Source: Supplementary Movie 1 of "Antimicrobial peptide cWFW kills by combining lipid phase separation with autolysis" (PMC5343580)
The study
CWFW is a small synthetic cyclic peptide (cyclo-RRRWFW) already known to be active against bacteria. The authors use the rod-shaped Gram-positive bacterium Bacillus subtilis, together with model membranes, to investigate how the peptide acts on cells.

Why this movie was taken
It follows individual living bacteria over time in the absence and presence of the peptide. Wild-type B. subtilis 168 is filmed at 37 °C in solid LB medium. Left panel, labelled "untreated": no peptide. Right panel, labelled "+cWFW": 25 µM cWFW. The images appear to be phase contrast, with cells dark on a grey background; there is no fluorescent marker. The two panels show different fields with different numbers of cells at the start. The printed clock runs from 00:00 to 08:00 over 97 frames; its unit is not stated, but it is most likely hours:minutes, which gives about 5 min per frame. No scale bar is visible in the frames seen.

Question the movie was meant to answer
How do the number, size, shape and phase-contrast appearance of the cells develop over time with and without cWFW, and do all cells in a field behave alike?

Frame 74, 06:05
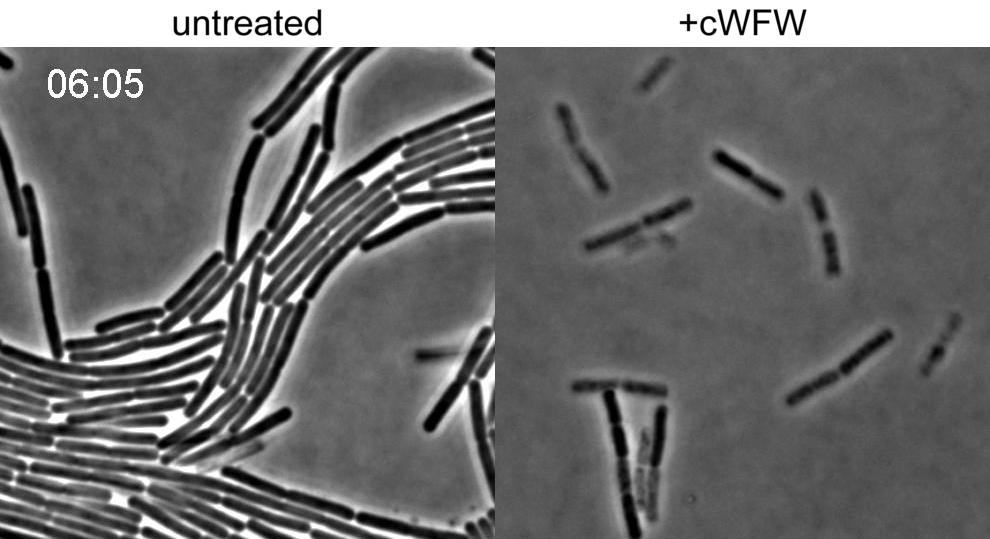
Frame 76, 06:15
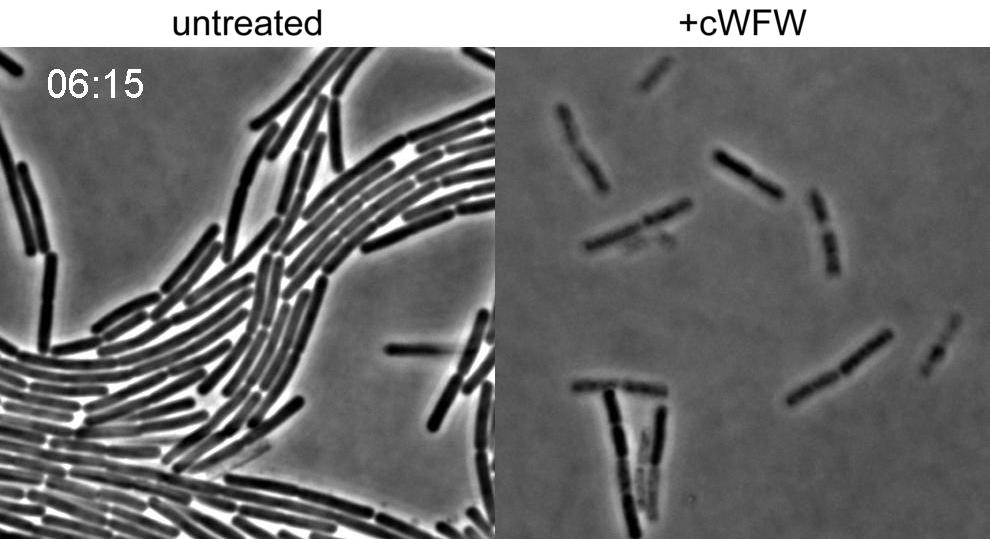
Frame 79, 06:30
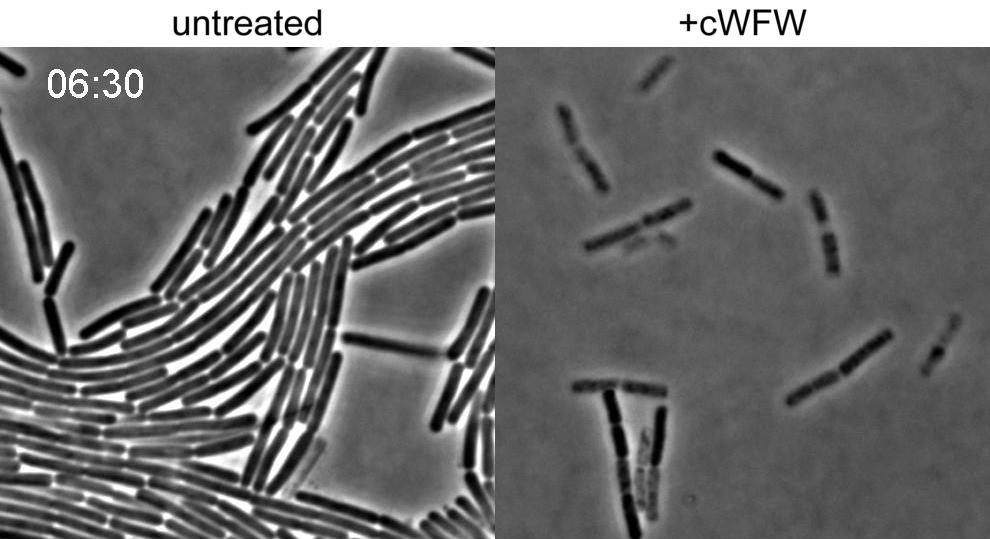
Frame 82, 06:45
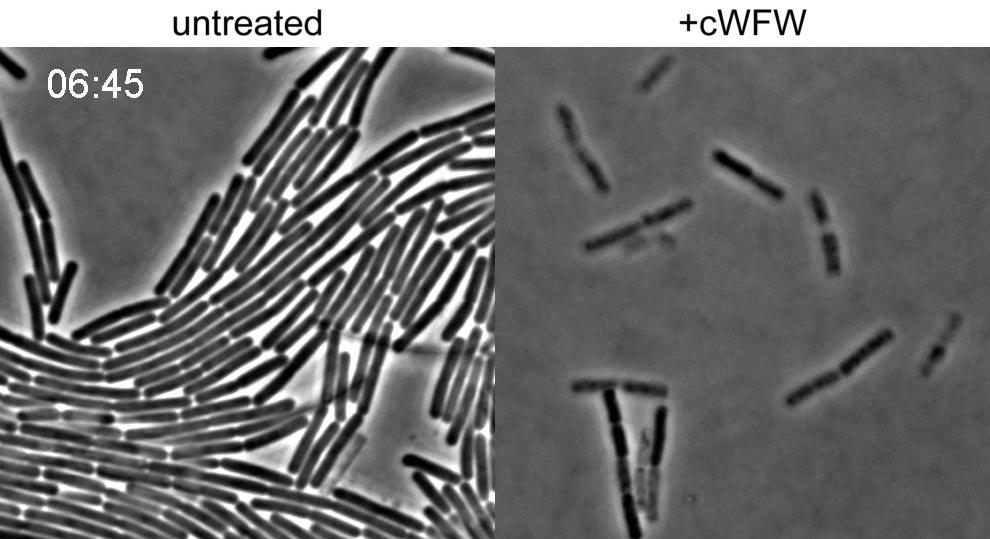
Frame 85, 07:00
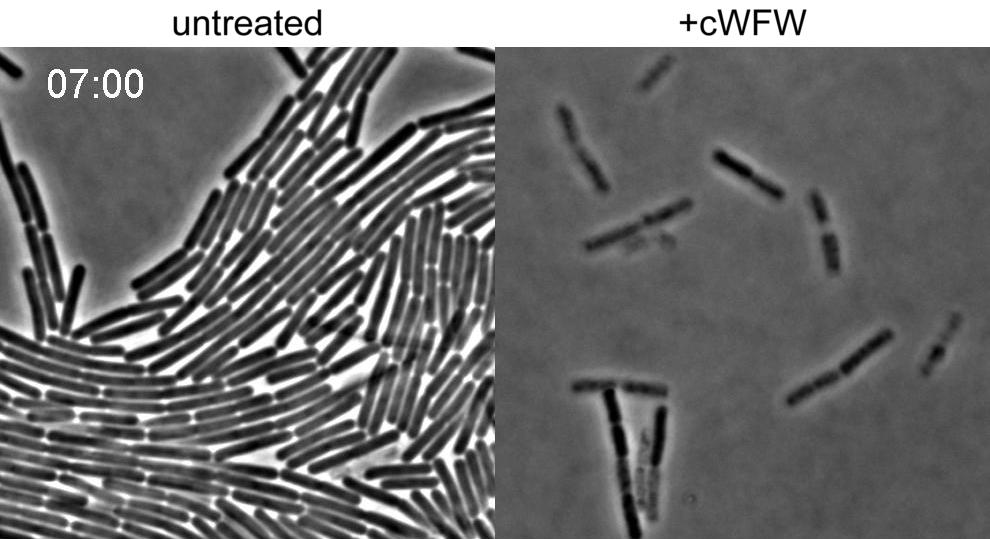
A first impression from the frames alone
Arrested cell loses its rod shape in stages, rounds abruptly and then empties only partly. Seen: after about six hours without division, this cell shortens and widens from about 06:00. A faint tail is left at one pole by 07:10. It rounds between 07:15 and 07:20 while keeping most of its contrast, then becomes narrower, longer and paler by 07:35. Its partner keeps its rod outline. Known: the peptidoglycan wall imposes the rod shape, and autolysins can breach it. Inference: the membrane still enclosed most of the contents hours into exposure, and the wall failed before the membrane did. That order (arrest, wall weakening, protoplast bulging, partial release) differs from direct pore lysis. The partial return to a rod outline is unusual and may mean the protoplast bulged through a local hole in a persisting wall and then deflated. This is one cell, near the resolution limit.

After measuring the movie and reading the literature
One peptide-treated bacterium rounds up, then deflates
In one of 23 treated bacteria followed, an already faded cell widened, withdrew from one end, became round within five minutes, stayed round for about ten minutes and then lost up to a fifth of its remaining darkness; a failing cell wall fits this, but neither wall nor membrane was labelled.

The central limit comes first: nothing in this movie labels the wall or the membrane, there is no second movie, and the event occurs in 1 of 23 treated cells that I traced. What follows describes that cell only.

Most cells under cWFW pale and turn grainy while keeping a rod outline; a few stay dark. One short cell empties between two frames and crumples. The focal cell takes another course. Its outline is longest near 05:20, then shortens and widens. Dark material withdraws from the outer pole and leaves a grey tail. Between 07:15 and 07:20 its length falls from 35 to 27 pixels and its inner width rises from 14 to 18, with 5% of summed darkness lost. A narrower strip gives 14%, because the bulge partly leaves the strip. The bulge is mainly on one flank. The cell stays round for three frames. Between 07:30 and 07:35 it loses another 16 to 21% in whole-cell measures and becomes narrower and slightly longer. In 18 other cells with usable width traces, width stays at or below 11.5 pixels late in the movie, against 19.5 here. Neighbours do not change at these moments, so drift and focus are excluded and tilt is unlikely.

A wall that gives way around a boundary still holding material is the best reading. The source paper shows that cWFW releases MreB, Mbl and MurG and that bulk lysis needs autolysins. The reader's stronger claim, that most contents were enclosed until the wall failed, is not supported. At least 29% of darkness had gone before rounding, and the early image is clipped at black. A permeable cell whose wall is finally digested remains a serious rival, and the thresholded area falls rather than rises on rounding. The slight return toward a rod could be deflation within a remaining wall or spilled material.

The paper cites the movie only for lysis and explains it at population level; its relevant figures and supplement show no such sequence. The nearest work opened shows B. subtilis without MreB bulging and lysing through misregulated hydrolases; related bulging and protrusion are known when lipid II supply is blocked or endolysin opens the wall. What remains new is one dated example under cWFW. A wall label with cytoplasmic GFP and an autolysin mutant, filmed faster, would settle the order and the cause.

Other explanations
1. Already permeable cell whose condensed cytoplasm rounds as the wall is digested, without turgor (about 28%). For: darkness loss and grain before rounding; thresholded area falls, 530 to 498 px. Against: outward bulge; a volume-of-revolution proxy rises from about 5570 (frame 72) and 6225 (88) to 7173 (89) and falls to 5911 (92), but it is blurred and weak; the second loss is a step.
2. Tilt toward the optical axis (about 4%). For: shortening. Against: width rises from 11.5 to 19.5 px and the event ends with a stepwise loss. No through-focus series to exclude it fully.
3. Focus, drift or display (about 1%). Against: checks.
4. PBSX endolysin lysis unrelated to the wall effect of cWFW (about 7%). For: wild-type B. subtilis 168 can induce PBSX, in a few percent of cells, which suits a 1-in-23 event (PMC5589764). Against: there ghost walls stay largely intact and membrane leaves as blebs; here the whole body rounds. Not tested.

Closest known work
Nearest: PMC8782873 (opened, passages): B. subtilis lacking mreB lose width control, bulge and lyse through misregulated peptidoglycan hydrolases. Same: species, MreB loss, hydrolases, bulging before lysis. Different: growing mutants, no peptide. Left as new: only that one cWFW-treated, non-dividing, already faded cell rounds late and loses darkness in a separate step.
PMC5343580 (opened): same movie and population-level mechanism, no single-cell sequence.
PMC10272550 (opened, passages): blocked lipid II supply gives gradual bulging before wall-less escape, needing LytE or CwlO; differs by osmotic protection and survival. Some mutant cells there turn pale as cylinders.
PMC5589764 (opened, passages): endolysin wall holes, membrane protrusion, ghosts with largely intact wall.
PMC3565739 (opened, passages): wall-hole size at which Gram-positive membrane protrudes and the cell lyses.
PMC8372035 (opened, passages): bulging then lysis in E. coli under a beta-lactam.
PMC4398456 (opened, passages): earlier cWFW work; passages returned do not treat lysis shape.
PMC4729933 (abstract only): prodigiosin induces autolysins in B. subtilis.

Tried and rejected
Drift, repeated frames and focus: rejected. Tilt: disfavoured. Search for a second example: 0 of the other 22 traced cells. Width jumps in traces H1, D1 and M3 come from neighbouring cells or very low contrast, not rounding. The short cell M4 drops from 18316 to 4719 between frames 39 and 40 and crumples without a round stage at 5-min sampling. Early lengths in a check include the partner cell and were discarded. Most rather than all cells fade: C1, C3 and E1 end with summed darkness at or above their start (ratio 1.02-1.17, affected by clipping and neighbours), N1 at 0.84, so my earlier wording was too broad. Changes at frames 6, 40, 54, 66 and 87 occur in many boxes and are treated as global.

